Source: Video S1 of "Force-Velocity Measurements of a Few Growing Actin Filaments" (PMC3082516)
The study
A cell-free system of purified proteins. Streptavidin-coated superparamagnetic beads about 1.1 µm in diameter carry biotinylated recombinant human gelsolin, which caps actin barbed ends and starts filaments that grow from their pointed ends at the bead surface. Beads are mixed with 2 µM rabbit muscle G-actin in polymerization buffer and sealed in a capillary. A homogeneous magnetic field lines the beads up in chains and pulls neighbours together with a force set by the field. The authors use this to study how a few growing filaments produce force.

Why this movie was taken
It is the basic illustration of the assay, one chain of beads in the magnetic field while actin polymerizes. Single bright-field view, 100x oil objective, no fluorescent marker; beads appear as dark rings with bright centres. The actin filaments are too sparse to be seen. Field strength, gelsolin density, frame interval and pixel size are not stated for this movie, and there is no printed clock or scale bar; the bead diameter can serve as a scale.

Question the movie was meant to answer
Does the arrangement or spacing of the beads in the chain change over time while actin polymerizes at their surfaces, and if so how?

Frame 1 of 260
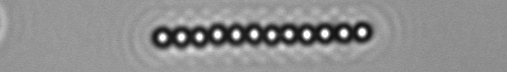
Gelsolin on each bead nucleates actin filaments and caps their barbed ends, holding those ends at the surface. Growth is therefore left to the pointed ends, which are the slower ends in other biochemical work but can still elongate in 2 µM G-actin, above their critical concentration of roughly 0.6 µM. The magnetic field makes each bead a dipole, so neighbours attract along the field and squeeze whatever lies between them. A filament in that gap can lengthen only if thermal motion of the bead or filament opens room for another subunit, about 2.7 nm of length each. Binding energy then becomes pushing force, as in the proposed Brownian ratchet at a cell's leading edge. The experiment asks whether a few such filaments can push the beads apart against the magnetic load.

At the start the attraction dominates: twelve beads form one closely packed, nearly straight chain, their dark rims meeting at almost regular intervals. If neighbours are touching or nearly so, each interval is about 1.1 µm and the chain about 13 µm long. Filaments may already have nucleated, but they are unseen and have opened no obvious gap. The slight zigzag probably reflects thermal motion or uneven contacts. This spacing is the baseline for judging later growth.

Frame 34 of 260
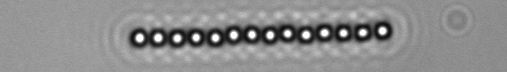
Two things lengthen the chain, and only one can be credited to actin. The chain gains a bead at one end by frame 8 and another at the opposite end by frame 12, making fourteen. Free beads are magnetized too, and the poles of a chain are where a neighbouring dipole is most strongly attracted, so this is magnetic capture.

The second change is subtler: the original twelve beads, unchanged up to frame 7, then spread by about 2.5% by frame 34, at a fairly steady pace. Taking the starting spacing as 1.1 µm, that averages nearly 30 nm per contact, equivalent to roughly ten subunits of filament length. Extra dipoles should slightly raise the compression, so capture does not explain the spreading. Pointed-end growth in the gaps probably does, though tilting or bending filaments could hide some of the elongation.

Contacts already differ: several open by 4-6% from the start while others stay shut. The outermost contact made at frame 8 is the fastest. Its bead docked at an ordinary close spacing and the gap opened only afterwards, so growth in place fits better than filaments that were already long on arrival. Lighter magnetic load at the chain end may help.

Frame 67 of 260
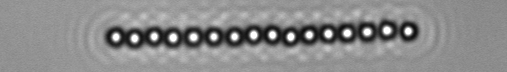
Filaments in the gaps keep pushing the beads apart against the magnetic squeeze, at a nearly steady pace. Mean spacing rises a further 4% or so by frame 67, roughly 50 nm per contact, or about 18 subunits of axial length. The chain's zigzag is far too shallow for straightening to account for this, and compression should have risen slightly, because two more beads joined, making sixteen. They arrive as a ready-made pair beside the chain at frame 49 and are docked at one end by frame 50, opposite the wide contact. That capture is a magnetic event.

Contacts differ: a few mid-chain gaps stay narrow while others widen, probably reflecting how many filaments each gap holds and where they lie. The gap within the arriving pair, now the outermost contact, is among the narrowest and stays so, which weakens my earlier idea that lighter end load explains the wide one. The gap where the pair joined is already wide on arrival and does not widen further by frame 67, perhaps because filaments had grown there unloaded before docking.

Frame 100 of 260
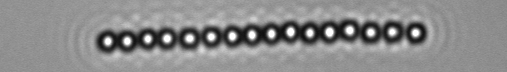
Actin growth now accounts for all of the chain's lengthening: sixteen beads remain throughout and none dock. End-to-end distance rises about 5.5%, steadily and rather faster than before, at nearly 2 nm per contact per frame. On the 1.1 µm starting scale, that is roughly 65 nm per contact, or about 24 subunits of axial length. Tilting of the whole chain comes and goes, so it is not the cause. Thicker rims in frame 100 reflect a focus change; bead centres keep separating.

Contacts diverge further. The fourth from the newly docked end opens by over a tenth and the last two at the opposite end by nearly as much, while the third and the seventh hardly move and most mid-chain ones gain only about 4%. Neighbours in one field and monomer pool probably differ in filament number, position or tilt. Because attraction between dipoles falls steeply with distance, a 5.5% wider spacing should lower the load by about a fifth if the field is constant, which could favour faster growth.

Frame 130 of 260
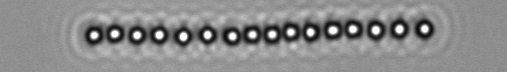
Actin filaments are now separating some beads quickly while other contacts stand still. The same sixteen beads stretch end to end by about 7%, a faster average than before. On the earlier scale, that is roughly 90 nm per contact, or some 33 subunits of axial length. Progress is uneven, with a quick stretch between frames 110 and 115.

Part of that stretch is one gap springing open. The third contact from the newly docked end, shut until frame 110, opens by nearly 90 nm in a single frame, stays open and then widens further, to about 16% by frame 130. Steady elongation at the recent pace could not supply that step. A filament may have swung upright into the gap, or two beads held together may have come free and been propped apart. A tight contact is therefore not necessarily permanently stalled.

The sixth and eleventh contacts open by about 15% more gradually, as elongation predicts, while the four adjoining contacts from the seventh to the tenth, and the twelfth, barely change. The still contacts may lack pushing filaments or carry too much load per filament. Pointed ends can also pause by themselves: in single-filament work with purified actin they were mostly inactive, growing only sporadically (PMC4375888).

The already widest end contact gains only about 7-8%, so falling magnetic load alone cannot explain which contacts grow fastest; filament number and geometry probably matter more.

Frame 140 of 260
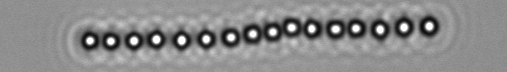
Actin filaments keep driving the sixteen beads apart, at about the same average pace as before. The chain's length hardly changes until about frame 133, then rises to about 2.7% by frame 140. On the earlier scale that is some 35 nm per contact, or about 13 subunits of axial length. The S-shaped bend comes and goes, so it is probably thermal; following the bead-to-bead path gives nearly the same gain.

The clearest local change is at the seventh contact from the newly docked end, one of the four static mid-chain contacts. It opens by nearly a tenth, about half of it in the first two frames and the rest more slowly, as if a newly engaged filament first props the beads apart and then elongates. The three contacts beyond it gain only a few percent at most. The recent fast openers, the third and sixth, show no clear gain, but ten frames of growth at the usual pace are no larger than the flicker in a single gap, so this is not evidence that pushing there has stopped.

Mean spacing is now roughly 25% above baseline, so if the field is constant, simple dipole attraction has fallen to under half, yet the average speed has not clearly jumped.

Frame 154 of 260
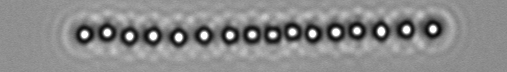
Actin filaments keep pushing the sixteen beads apart, now mainly in the outer parts of the chain. The chain lengthens by about 2.5%, on the earlier scale some 35 nm per contact or 13 subunits of axial length. Its bend relaxes, but that adds almost nothing to the bead-to-bead path. Much of the gain appears between frames 149 and 152, when focus also shifts, so the abruptness is uncertain; the overall gain holds because frames 140 and 154 are similarly focused.

The newly docked outermost contact, long among the narrowest, opens by about 9%, and the two at the opposite end by roughly 5%. The stretch from the seventh contact to the thirteenth gains only about 1%, including the seventh, which had just opened. End contacts lack some attraction from farther dipoles, so lighter load may help after all. The second contact does not widen clearly, however, so filament number and geometry probably still matter.

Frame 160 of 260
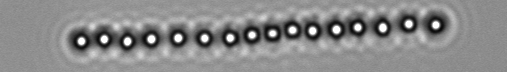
Actin filaments probably add a little more separation here, but the chain also breathes by over a third as much. The sixteen beads lengthen by about 0.6% at frame 155, fall back at 156, then end about 1.7% longer, mostly after frame 158. That is roughly 25 nm per contact, or 9 subunits axially. The brief excursion is too reversible to be growth; filaments bending or tilting, or beads moving out of plane, could produce it. Part of the final gain may be similar.

The fourth contact from the newly docked end gains most, about 5%, but nearly all of it appears in one frame, so no single gap can be said to grow steadily over so short a stretch. The eighth to tenth remain only about 11-14% above baseline, against nearly 50% for the widest end contact. In a constant field, simple neighbour attraction would be about three times stronger in those tight gaps, so early differences between contacts may partly reinforce themselves.

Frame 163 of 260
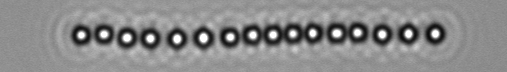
Actin produces no measurable net extension here: all sixteen beads stay in place, and the chain lengthens by only about 0.2% at frame 161 before returning to its frame 160 length. At the recent average pace, three frames should bring about 0.7%, no more than the reversible breathing seen earlier, so this pause is not evidence of stalling. The more useful point is that the length gained by frame 160 is kept, which makes it more likely that much of that gain was real filament growth. Individual contacts change by a few percent at most, too little to separate from flicker.

The chain instead swings from a tilt of nearly 3 degrees to almost level, probably thermal motion about the field direction. Near the newly docked end, the second bead shifts sideways by roughly 0.1 µm relative to its neighbours and back, with little change in spacing. The filaments there probably act as struts that can pivot or bend, rather than as rigid links.

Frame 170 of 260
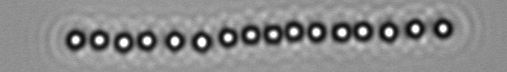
Actin filaments are probably pushing again after the brief pause, and one of the tightest, most heavily loaded gaps now opens. The same sixteen beads stretch by about 3.8%, on the earlier scale some 55 nm per contact, or 20 subunits axially. The bead-to-bead path grows by as much, so bending and tilting do not explain it. About 2.5% accumulates by frames 168-169; the last step adds roughly 1.5% at once and may partly be breathing.

From the newly docked end, the tenth contact stays shut until frame 169, then opens by over a tenth in one frame, about 150 nm. Steady growth at the recent pace could not do that; a tilted filament swinging upright, beads that were stuck together coming free, or a thermal excursion might. The eighth ends about a tenth wider, but it fluctuates by several percent from frame to frame and half of that gain may be flicker, so renewed elongation there is uncertain. The ninth gains little and the twelfth none. Tight gaps are therefore not necessarily locked shut by magnetic load, which weakens my self-reinforcement idea.

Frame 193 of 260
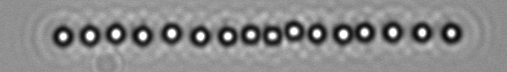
Actin filaments keep pushing the sixteen beads apart at roughly the average pace held since frame 130. The chain lengthens by about 5.6%, on the earlier scale some 80 nm per contact or 30 subunits axially, with only a short lull around frames 178-181. The bead-to-bead path gains as much, and no bead docks.

About nine-tenths of the gain comes from the outer contacts. The first and third from the newly docked end open by about 13-15%, and the three at the opposite end by 5-10%, while the seventh to twelfth together gain little under 2%. Missing distant dipoles should lighten an end contact by only about a tenth, so wider local spacing or more filaments probably matter more.

Two modes of opening appear side by side. The third contact, flat for some twenty frames, gains about 110 nm in one frame at 174-175 and keeps it, while the first widens gradually and so does the tight ninth, by some 7%. The tenth contact's sudden opening has also held, which favours a filament propping it open over a passing thermal excursion. The eighth slips back and fluctuates.

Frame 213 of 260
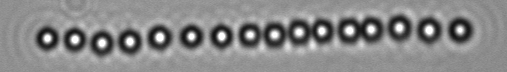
Actin filaments keep pushing the sixteen beads apart, but most of the work has moved inward. The chain and its bead-to-bead path both lengthen by about 6%, on the earlier scale some 95 nm per contact or 35 subunits axially. Up to frame 210 the pace matches the previous interval. Roughly 2% then comes in three frames, with a focus change that makes its exact size uncertain.

The fifth to ninth contacts supply about two-thirds of the gain. The eighth and ninth widen fairly progressively by about 12%, as elongation would predict. The seventh barely moves until frame 212, then opens by nearly a fifth, over 200 nm, in a single frame. That is too fast for steady growth, so a long, tilted filament may have swung upright; whether it holds will test this. The tenth, twelfth and thirteenth scarcely change.

Because these tight gaps outpaced wider ones, my suggestion that wider local spacing favours growth is weakened; filament number and geometry fit better.

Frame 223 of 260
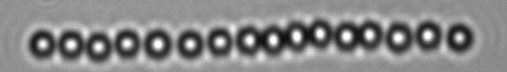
Actin growth is only marginally detectable here, because the increasingly loosely held chain fluctuates more than it grows. All sixteen beads remain. Chain length dips by about 0.5% by frame 216, jumps by over 2% at frame 218, then wavers and ends about 1% longer, some 15-20 nm per contact. Frames 213 and 221, more similar in focus, suggest 1.5%, still below the recent pace, though ten frames are too few to call a slowdown.

The seventh contact passes its test: its bead swings up to about 0.4 µm sideways of the next one, yet their separation stays mostly near its widened value. A filament probably props it open and can pivot.

The widest end contact flickers by about a tenth, while the tight tenth and twelfth change much less. In a constant field, simple dipole attraction at that end is probably near an eighth of its starting value, so thermal motion moves the bead farther. The eighth to twelfth contacts together gain nothing.

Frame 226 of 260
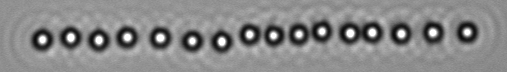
Actin filaments are probably still pushing, though only part of this stretch can safely be called growth. All sixteen beads remain and the chain lengthens by about 2%, roughly 30-35 nm per contact, in an uneven sequence: up about 1% at frame 224, slightly back at 225, then up again at 226. Frames 224 and 226, similarly focused, give about 1%. Uneven focus along the chain at 225 suggests out-of-plane tilt, which may contribute to that brief shortening.

The length at frame 226 exceeds the frame 218 peak, and the average since frame 213 is close to the earlier pace, so frames 213-223 probably did not mark a real slowdown.

The gain sits mainly in the fourth contact, the ninth and eleventh, and the last two at the opposite end, each 6-9% wider. None of these can be called growth by itself: each gap now flickers by about that much, and the outermost swings from nearly 2 µm to over 2 µm between frames 225 and 226. The first, eighth and tenth hardly change, and the twelfth closes slightly. At the seventh, beads again sit about 0.4 µm sideways of each other with their separation nearly kept, consistent with a pivoting filament strut.

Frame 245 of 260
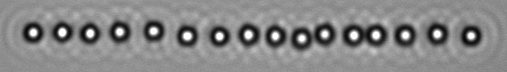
Actin filaments keep pushing the sixteen beads apart, now mostly in the half of the chain nearer the newly docked end. The chain first shortens by just over 1% by frame 229, then lengthens to finish about 3% longer. That is roughly 50 nm per contact, or 19 subunits axially, and straightening explains little of it. The average is slightly below the earlier pace, but breathing could cover the difference.

The third to ninth contacts supply nearly all the gain. The fifth and sixth drift wider beneath their flicker, as elongation predicts; the eighth opens by over a tenth, mostly by frame 232, and largely holds. The thirteenth also opens by about a tenth but closes again, so that was probably bending or thermal motion.

The seventh contact's beads rock repeatedly between nearly in line and about 0.35 µm sideways of each other, with their separation kept, again favouring a pivoting strut. The twelfth hardly moves at all. Strong load with few effective filaments could explain that, but so could filaments lying beside the gap or beads stuck together.

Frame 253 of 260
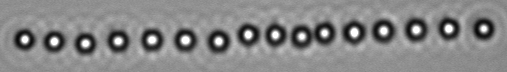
A gap that had stayed nearly shut springs open here, probably through rearrangement of existing actin filaments rather than a burst of growth. The twelfth contact from the newly docked end is unchanged through frame 248, widens by about 30% (roughly 0.4 µm) by frame 249, and holds to frame 253. That equals some 150 subunits in one frame, far beyond the recent pace. A long, tilted filament may have swung upright, perhaps as a bead turned: spherical superparamagnetic beads can rotate while their moment stays along the field (PMC5691053). Two beads stuck together could also have come free and been propped apart by filaments already grown beside the gap. Simple dipole attraction there would fall to nearly a third, helping it stay open. Filament length may thus have built up unseen while the gap stood still.

All sixteen beads remain, and the chain lengthens about 5%, a third of it from this contact. The second, third and thirteenth end about a tenth wider, but they flicker too much for growth to be claimed, and the thirteenth had opened before the twelfth sprang. The eleventh, the twelfth's other neighbour, gains only about 2%, so release of one gap does not clearly carry its neighbours along.

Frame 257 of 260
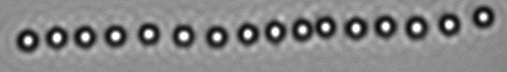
Thermal breathing outweighs actin growth here, and part of the last gain was borrowed rather than built. All sixteen beads remain, but after rising about 1% at frame 254 the chain shortens to finish roughly 0.8% below frame 253. The bead-to-bead path shrinks equally, so bending of the chain is not the cause. Depolymerization is unlikely, since the filaments began in monomer well above their critical concentration and the loss is local. Filaments bending or tilting, or beads moving out of plane, fit better.

The second and third contacts from the newly docked end close by about 8%, and the thirteenth by about 5%. These are the gaps that had just widened, so much of that widening was flicker.

The twelfth contact, by contrast, keeps its sudden opening, favouring a filament prop. At the seventh, the sideways offset of about 0.35 µm disappears at frame 255 with separation nearly kept, again like a pivoting strut. The tenth remains tightest and barely fluctuates, as strong attraction predicts.

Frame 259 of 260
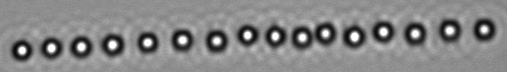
The chain breathes out again, and this short stretch cannot separate new actin growth from recovery of the length just lost. All sixteen beads remain. The chain lengthens by about 1.5%, nearly all by frame 258, and ends only about 0.7% beyond frame 253. The second and third contacts reopen by about 3-5%, while the thirteenth opens by nearly a tenth and then largely closes, confirming that these gaps flicker, probably as filaments bend and pivot.

The twelfth contact still holds its opening. The tenth stays tightest: its beads shift sideways of each other with separation nearly unchanged, so a closely spaced pair can pivot too.

Overall, mean spacing is now roughly 70% above baseline, nearly 0.8 µm of added separation per contact, or some 290 subunits axially. In a constant field, simple dipole attraction at that spacing is near an eighth of its starting value. Sustained, uneven pointed-end growth, overlaid by filament rearrangement and thermal motion, remains the best explanation.

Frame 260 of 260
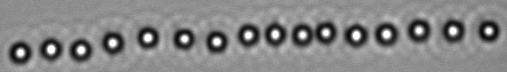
The final one-frame extension is probably mostly breathing of a loosely held chain, with any new actin growth hidden inside it. The sixteen beads lengthen by about 1.3%, roughly six times the average gain per frame since frame 130. The bead-to-bead path gains as much, so straightening is not the cause. Several contacts widen by 3-5%, including the first, third, eleventh and thirteenth from the newly docked end. The fifth widens by about 5% while the sixth shrinks by as much: the bead they share moves toward the middle of the chain, as expected if the filaments beside it bend or pivot.

The twelfth contact stays open and the tenth remains tightest, so differences between gaps outlast this flicker.

The movie therefore answers its question: spacing rises by about 70%, unevenly, against magnetic attraction. Pointed-end growth fits best, but the filaments are unseen and this movie has no actin-free control. Without a stated field or frame interval, it cannot by itself give force or velocity.

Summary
Gelsolin on each bead caps and holds actin barbed ends, leaving pointed ends to elongate in the gaps. The magnetic field squeezes neighbours together, so filaments can lengthen only by pushing against that load, probably by capturing thermal fluctuations. Twelve close-packed beads formed the first chain. Magnetic capture added one bead at each end by frames 8 and 12 and a ready-made pair at frames 49-50; all later lengthening came from wider gaps. If the starting spacing was 1.1 µm, mean spacing gained only about 1 nm per frame to frame 34, about 2 nm over frames 67-100, 3 nm over frames 100-130, then averaged about 4 nm per frame. Spacing was about a quarter above baseline by frame 140, 35% by 170, 60% by 245 and just over 70% by 260. The last value is about 0.8 µm, or roughly 300 subunits axially. Most gaps widened fairly steadily, while a few stayed shut and then opened in sudden jumps. As attraction weakened, filament rearrangement and thermal motion made the chain breathe more visibly.

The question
Yes. The beads spread apart progressively along the field. Frames 1, 140, 170, 245 and 260 show this clearly, and frames 50-260, with a constant sixteen beads, exclude bead addition as the cause. The arrangement remains a single chain, but its regular spacing is lost: at frame 260 the widest gaps are about twice the original spacing, while the tenth from the newly docked end is only about 30% above it. The movie answers the question about spacing clearly and the question of mechanism only partly. Pointed-end growth fits best, but filaments are unseen, there is no actin-free control, and a falling field is not excluded. Force and absolute speed cannot be obtained.

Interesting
1. Extension sped up about threefold by frame 130, then rose only slightly while calculated attraction kept falling. Growth may have been approaching its unloaded rate, although new filaments or monomer depletion could also shape the curve. Confidence is low to moderate. Stepping the field up and down at fixed spacing would separate load from time.

2. Gaps that had stalled sprang open within a single frame and held: the third by nearly 90 nm at frames 110-111 and about 110 nm at 174-175, the tenth by about 150 nm at 169-170, the seventh by over 200 nm at 212-213, and the twelfth by about 0.4 µm at 248-249. Steadily widening gaps showed no held jump as clear as these. Long, tilted filaments may have swung upright, or stuck beads may have come free. I am fairly confident that this was not steady elongation, but less sure of the cause. Faster imaging with sparsely labelled filaments could show it.

3. Beads at the seventh contact rocked sideways by up to 0.4 µm with their separation nearly kept (frames 215-255), but only after that gap had sprung open. Filaments may pivot at their gelsolin anchors, so part of their push could come from confined rotation. Confidence is moderate. Three-dimensional tracking at different fields and gelsolin densities, compared with more rigidly anchored filaments, would test this.

